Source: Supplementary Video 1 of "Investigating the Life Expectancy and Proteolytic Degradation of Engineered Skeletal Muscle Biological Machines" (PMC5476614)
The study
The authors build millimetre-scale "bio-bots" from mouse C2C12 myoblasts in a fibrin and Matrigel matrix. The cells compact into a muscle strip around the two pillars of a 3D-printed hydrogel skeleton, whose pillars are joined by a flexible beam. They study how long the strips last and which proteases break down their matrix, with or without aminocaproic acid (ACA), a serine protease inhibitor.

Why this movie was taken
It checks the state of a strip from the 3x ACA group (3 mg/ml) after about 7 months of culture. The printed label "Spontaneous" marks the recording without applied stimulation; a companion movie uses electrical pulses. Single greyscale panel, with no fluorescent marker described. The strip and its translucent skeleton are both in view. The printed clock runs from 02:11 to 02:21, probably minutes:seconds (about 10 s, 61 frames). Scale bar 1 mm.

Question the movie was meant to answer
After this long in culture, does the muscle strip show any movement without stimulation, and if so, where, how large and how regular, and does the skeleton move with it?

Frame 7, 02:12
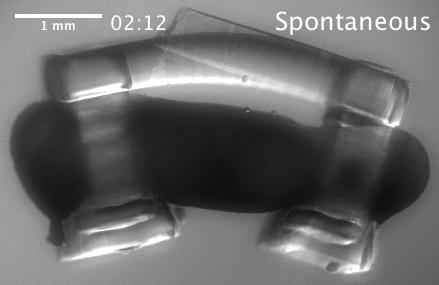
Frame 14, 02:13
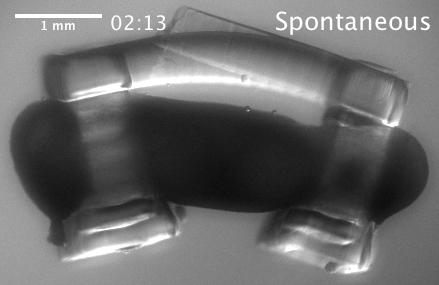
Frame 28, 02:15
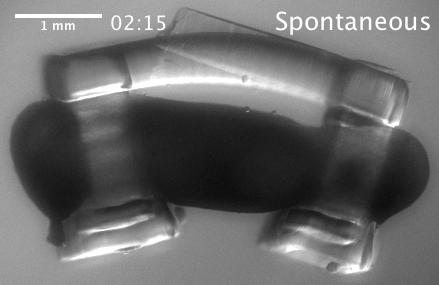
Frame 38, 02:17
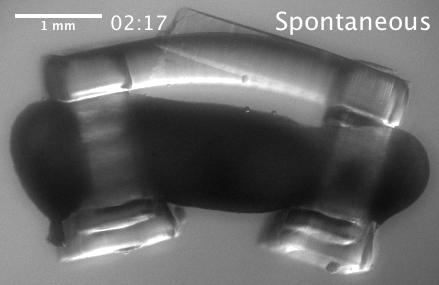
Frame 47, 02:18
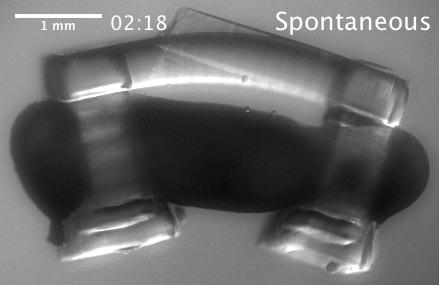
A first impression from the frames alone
The rhythm warms up, possibly in steps, from 0.83 s to 0.57 s to 0.50 s. Seen: pulls peak at frames 14, 19, 23, 26, 29-30, 33, 36, 39-40 and 43, then every third frame. The first intervals are about 0.83 and 0.67 s. The five from frame 26 to 43 average 3.4 frames (about 0.57 s), and all six after that are 3.0 frames (0.50 s). The peaks split over two frames near 29-30 and 39-40 support a true period between three and four frames in the middle stretch. Inference: a self-firing group accelerates after starting, then either approaches a limit smoothly or switches to a faster leading group near frame 43. Ion accumulation, calcium loading or takeover by another focus are possible causes.

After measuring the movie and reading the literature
Old lab-grown muscle speeds its twitches after starting
In the one recorded bout of one seven-month-old lab-grown mouse muscle strip, two still seconds are followed by 15 unprompted twitches, first 0.83 s apart, then about 0.57 s, drifting down to about 0.50 s.

This rests on one bout from one strip, and no test of repetition, of where the twitch starts, or of what drives it can be run here. The companion movie is electrically paced.

Within that bout the strip really does speed up. For 13 frames the foot is still to within 0.02 px; it then makes 15 pulls of roughly 12-19 µm. The peak frames are as the first reader listed, including the split peaks at 29/30 and 39/40.

The shape of the acceleration needs correcting. At six frames a second, whole-frame intervals are coarse. Fitting a common pulse shape gives 0.83 s, then 0.56-0.60 s twice, 0.52-0.56 s for the next four, and about 0.50 s to the end. The 0.67 s interval is a whole-frame effect: a true interval that long would have been recovered in simulation (5 of 5). The decline survives removal of the long first interval (rho -0.89), and a linear decline then beats one or two steps. Against this, three segments did as well as a smooth curve in two of three fits when all intervals were kept, and two of five simulated smooth trends were misread as steps. Steps are disfavoured, not excluded.

The paced movie validates the timing: the same fit gives 7.1 frames at 1 Hz and 3.55 at 2 Hz, with an abrupt change. Frame loss is unlikely, since no frames repeat and the clock advances evenly, but original timestamps are missing.

Why the rate rises is untested. A takeover by another group might change how the skeleton moves. Ratios of motion between parts do shift, by up to about 18%, but mostly with the size of the pull rather than at frame 43. That weakens the takeover idea without excluding it. Hidden 2 Hz pacing is unlikely, given the gradual approach and the labels. Muscle-intrinsic firing is plausible from neuron-free myotubes and fibrillating denervated fibres; ion or calcium build-up is speculation.

The paper already plots this recording: Supplementary Figure S3c shows the silence and the same 15 spikes with shortening gaps. Its legend and the text passages read say only that strips contracted spontaneously, and Figures 1, 3 and 4 show no twitch timing. What is left as new is the sub-frame timing and the remark itself: a modest lead for longer, faster recordings.

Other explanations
1. Switch to a faster leading group near frame 43. For: mean interval falls from 3.27 to 3.04 frames; the best single break is interval 8, the one just before frame 43; motion of several parts relative to the foot falls by up to about 18% across epochs, several standard errors for rtop, rend x and beam y. Against: per beat, most of these ratios follow pull size more strongly than beat number (rtop rho -0.91 against -0.74; rend x -0.87 against -0.65), and two large pulls before frame 43 have ratios close to those after it in several parts (rtop 0.461, 0.459 against 0.451; rend x 0.063, 0.068 against 0.065); linear beats one step by 4-11 AICc units, exponential by 2-8. Likelihood 0.2. 
2. Frame sampling produces the trend. For: it does create the apparent 0.67 s interval. Against: 5.05 frames first, 3.04 later, errors mostly 0.02-0.07. Likelihood 0.02. 
3. Dropped frames. Missing frames early would make early intervals look shorter, not longer; loss late would be needed, and clock and ripple show no clear break, though neither is independent proof. Likelihood 0.04. 
4. Hidden electrical pacing raised to 2 Hz. For: the limit, 0.50 s, equals a paced rate in Video 2. Against: movie and figure are labelled spontaneous; intervals shorten gradually while paced intervals switch abruptly; bubbles seen in Video 2 are not seen here. Likelihood 0.05.

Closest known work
Nearest: PMC5476614 (source, opened), the same bout plotted in S3c; new here are only the sub-frame intervals and the remark that they shorten. 
PMC6444989 (opened, passages): related muscle rings with motor neurons twitch unprompted at about 1.6 per second at 2 h and 0.9 at 24 h; glutamate raises the rate. Same: rhythmic unprompted twitching of engineered muscle. Differs: neurons present, rates compared between sessions, not within a bout. 
PMC5095645 (opened, passages): neuron-free rat myotubes fire spontaneous concerted bursts; depolarisation raises the frequency of small potentials. Differs: 2D, days old, electrical; no interval trend in the passages read. 
PMC4273590 (opened, passages): denervated fibres fibrillate by spontaneous sodium-channel activation; no within-bout acceleration in the passages read. 
PMC10640616 (abstract only): C2C12 has negligible spontaneous activity, a contrast.

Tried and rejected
Three-stage staircase with a 0.67 s second interval: rejected for that interval; steps as such are disfavoured, not excluded (a check favours three segments in two of three fits when the first interval is included). Growth of twitch size: raw peaks rise from about 1.2 to 1.65 px, but fitted amplitudes depend on assumed shape and smoothing, so no claim. My earlier wording that the pattern of pull is unchanged: withdrawn, because ratios shift by up to about 18%, mostly with pull size. Brightness ripple as an independent clock: its period is near one second in both movies, origin unknown, so weak weight. The simulations use the right pulse shape by construction and five runs each, so they overstate real precision. Literature searches found no paper on within-bout acceleration in engineered skeletal muscle, but cover only titles and abstracts in PubMed Central.

